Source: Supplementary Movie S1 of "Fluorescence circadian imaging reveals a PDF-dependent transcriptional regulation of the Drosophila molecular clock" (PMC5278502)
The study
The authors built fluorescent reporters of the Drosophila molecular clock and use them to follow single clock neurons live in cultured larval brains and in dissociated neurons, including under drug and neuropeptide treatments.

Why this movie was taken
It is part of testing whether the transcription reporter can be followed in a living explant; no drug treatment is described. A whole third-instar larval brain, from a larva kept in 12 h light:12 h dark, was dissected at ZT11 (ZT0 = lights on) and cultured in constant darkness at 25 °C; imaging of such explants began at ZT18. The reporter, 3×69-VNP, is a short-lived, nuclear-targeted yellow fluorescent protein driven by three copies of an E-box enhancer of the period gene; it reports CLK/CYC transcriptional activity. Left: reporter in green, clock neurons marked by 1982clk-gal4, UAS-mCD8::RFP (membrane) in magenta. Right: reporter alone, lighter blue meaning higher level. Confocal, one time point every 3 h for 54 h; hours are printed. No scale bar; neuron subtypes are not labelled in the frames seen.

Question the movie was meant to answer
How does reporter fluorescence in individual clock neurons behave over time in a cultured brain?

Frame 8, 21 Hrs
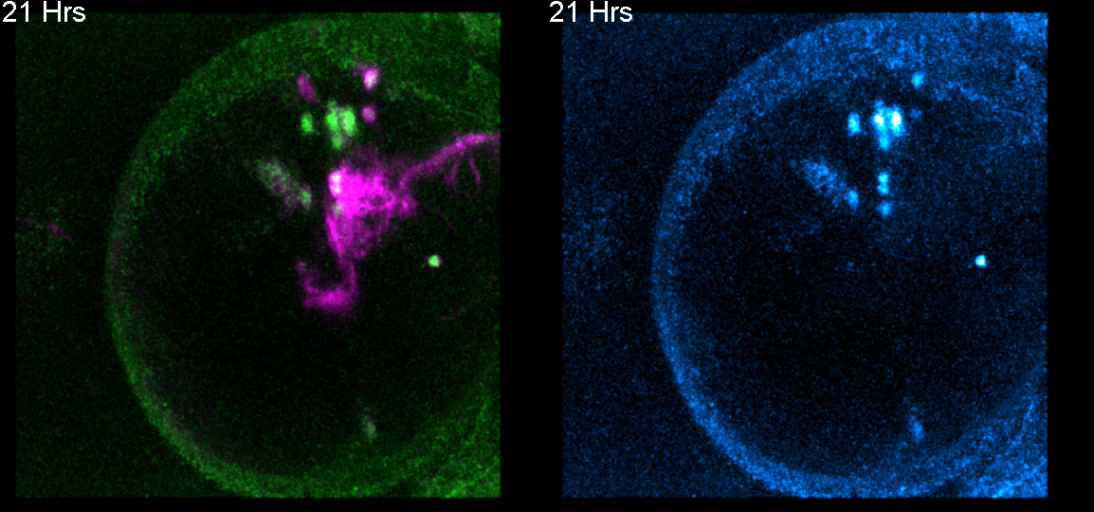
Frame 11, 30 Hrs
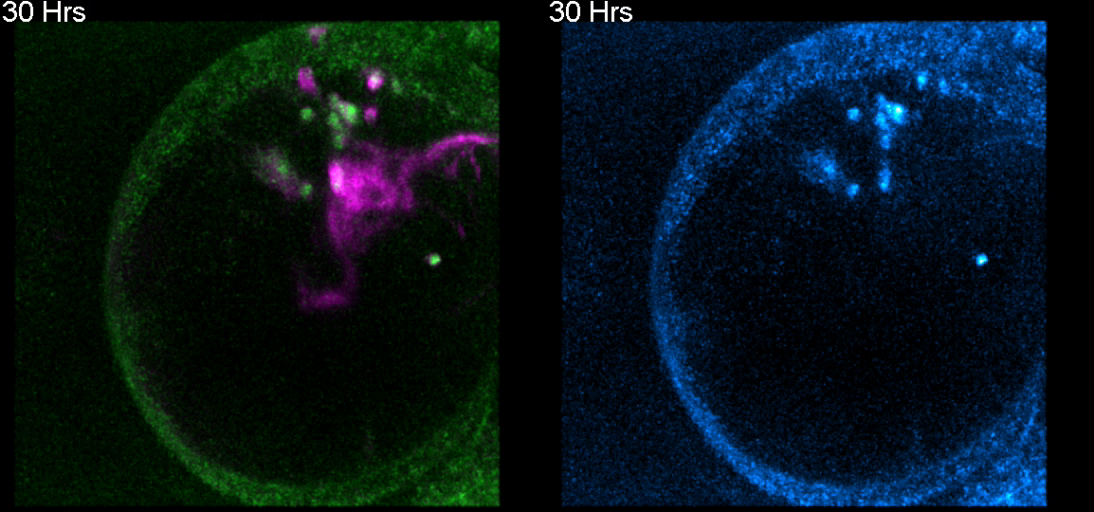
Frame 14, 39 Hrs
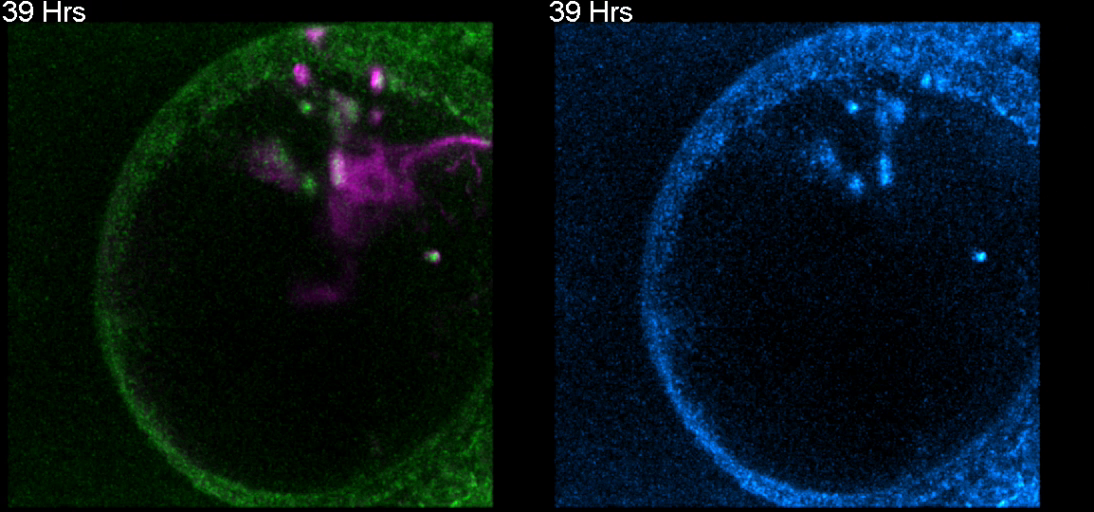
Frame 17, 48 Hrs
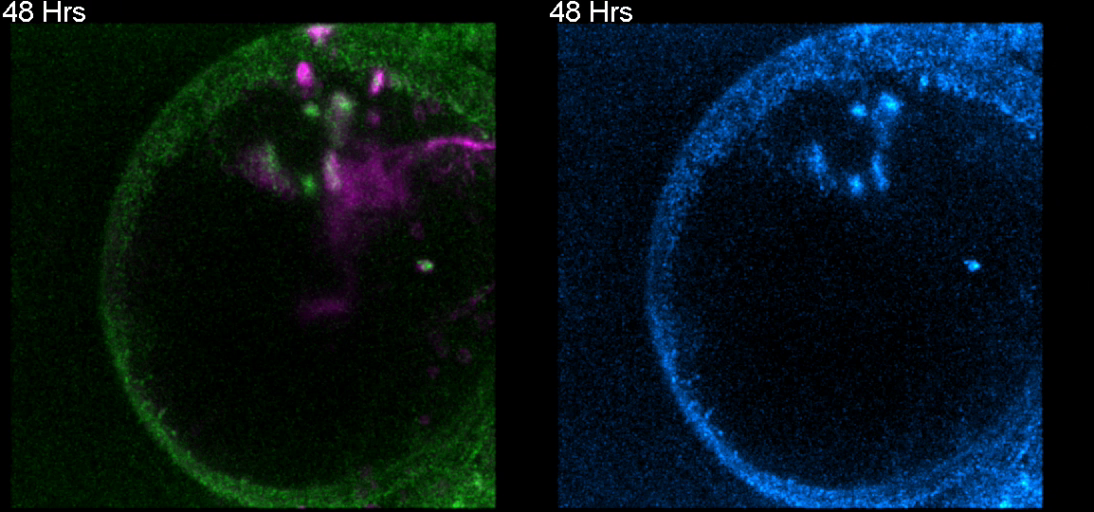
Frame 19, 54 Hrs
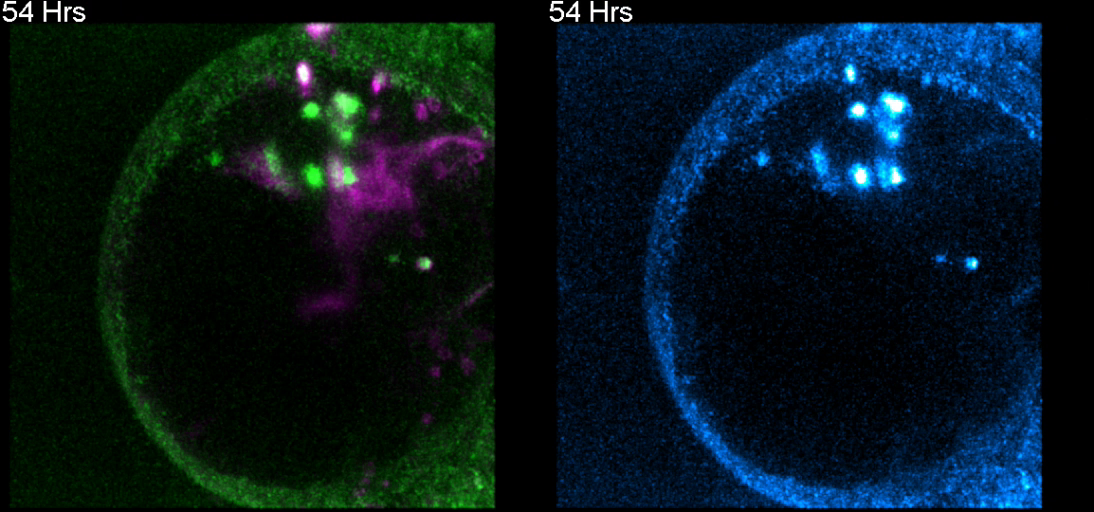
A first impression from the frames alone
The cell that loses VNP first also regains it first. Seen: the outlying cell dims by 18-21 h while the central pair keeps saturated cores, the last of them to about 30-33 h. At 51 h the outlying cell is already bright, while the central cells regain saturated cores only at 54 h. Inferred: a preserved order would suggest that each neuron keeps a phase offset through the apparently silent interval, so its clock may have kept running below reporter detection. A stochastic or toxic late switch-on would not predict this order. It is one ordering in one brain, and initial saturation limits it.

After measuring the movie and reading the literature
Clock cells do not keep their dimming order
In one cultured fly larval brain, an outlying cell dims before two bright neighbours and is fully bright again before them, but other tracked cells break this order, so a kept order of timing is not supported.

The reader saw an outlying reporter-positive cell dim before its bright neighbours and brighten before them, and proposed that each neuron keeps a phase offset through a silent interval. That claim needs several brains, finer sampling and 3D tracking; none is available. The one test the movie allows, comparing fall order with rise order, came out against it.

I measured the green channel and followed six nuclei. The visible part is real but narrow. The outlying cell, A, leaves saturation by 18-21 h, the central pair at about 27-33 h. At 51 h A reads 252 of 255 and the pair about 176; the pair returns at 54 h. Gain is steady and A's local red signal is flat across that step.

The rule fails in other cells. C3, beneath the pair, crosses before A at all five thresholds, by about one frame, and is last of six to return. D, never bright earlier, rises with A. The pair actually turns upward at 42-45 h, while A is still at its minimum at 45 h; A only reaches high level first. Fall and rise ranks are never positively correlated (rho -0.2 to -0.8, n=4), although simulated preserved offsets were recovered by the same test. A's lead over the second central cell shrinks from 11.7 to 2.3 h, and A never drops below 37% of its clipped maximum.

Some results weaken my refutation. Scaled to their own ranges, A and C3 fall together at 22.9 h. The pair merges after 42 h, and C3 is lost in the column at 39-48 h, so the nucleus returning there may be another. I therefore claim only that a kept order is unsupported in this brain.

The likeliest account is ordinary: loosely timed cell-to-cell variation, read through a clipped display. Fig 2a of the source paper plots it, with scattered single-cell traces, periods of 21-36 h and only 50-76% of cells rhythmic. Population means differ between subtypes. Order is not tested there, and plots end at 48 h. Reappearance of characteristic phase or return patterns is a known question in the mouse suprachiasmatic nucleus.

What remains is that two of six cells, A and D, reach high level one frame early. Whether cell class, position or depth causes this is untested; C3, also poor in the driver marker, returns late. New spots at 54 h leave late general activation open.

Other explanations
(a) Preserved per-cell phase offset: about 8%. For: A leads C1/C2 at high thresholds. Against: C3, D, shrinking gap, central pair turning up first. Could survive if C3 at 54 h is another nucleus and cell periods differ.

(b) Amplitude or clipping effect: likely contributor, not exclusive. C1 and C2 are clipped over more pixels than A, so they leave saturation later without needing a later phase. Does not explain A's jump at 51 h.

(c) Cell class sets return order: about 10%. For: A and D look nearly pure green at 51-54 h beside grey central cells. Against: local-ring RFP at 51 h is A 40, C1 72, C3 16, D 19, so C3 is as RFP-poor as D yet returns late. Identities unknown; S2's caption warns that late larval glia express PER.

(d) Depth or focus: about 5%. A's local RFP is 38 then 40 while green goes 126 to 221. No z data in the movie, so not excluded.

(e) Late general switch-on or toxicity: about 7%. Three spots appear only at 54 h, one an RFP-marked cell going from 83 to 250; isolated neurons in this system show rising VNP. It does not explain the earlier decline. Not excluded.

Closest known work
Nearest: PMC5278502 (source, opened). Same reporter and explants; plots heterogeneous single-cell traces. Left over: a within-brain comparison of fall and rise order, here negative in one brain.

PMC5643464 (opened, passages): same lab, dissociated neurons, mostly steady VNP increase; clocks called intrinsically unstable without the circuit. No explants, no order.

PMC8211545 (opened, passages): single-cell PER/TIM luciferase in adult brains over 11 days, phase and synchrony in LD and DD. Better sampled; adult, other reporter.

PMC7382950 (opened): single-cell PER-LUC in adult explants; of two neurons shown, one scored rhythmic.

PMC3510091 (opened, passages): mouse SCN cells regain rhythms in cohorts after TTX washout, with a lateral-to-medial pattern and independent of intrinsic period.

PMC3017566 (opened, passages): mouse SCN regional phase differences intrinsic; cites earlier work that they are re-established after reset. Known form of the reader's hypothesis.

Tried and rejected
Gain change at the end: rejected, background steady. Refocusing for A's return: not favoured, not excluded. Aperture or position error behind C3 before A: 98% robust at two thresholds, but a tie by own midpoint. Rank test lacking power: positive control recovered a preserved order. Track hopping behind the central pair's early upturn: same result with a fixed box. Other movies: unsuitable. Period or phase fits: not attempted, clipped and under two cycles. My earlier statement that A is back first without qualification was too strong: it fails at thresholds 130 and 110.

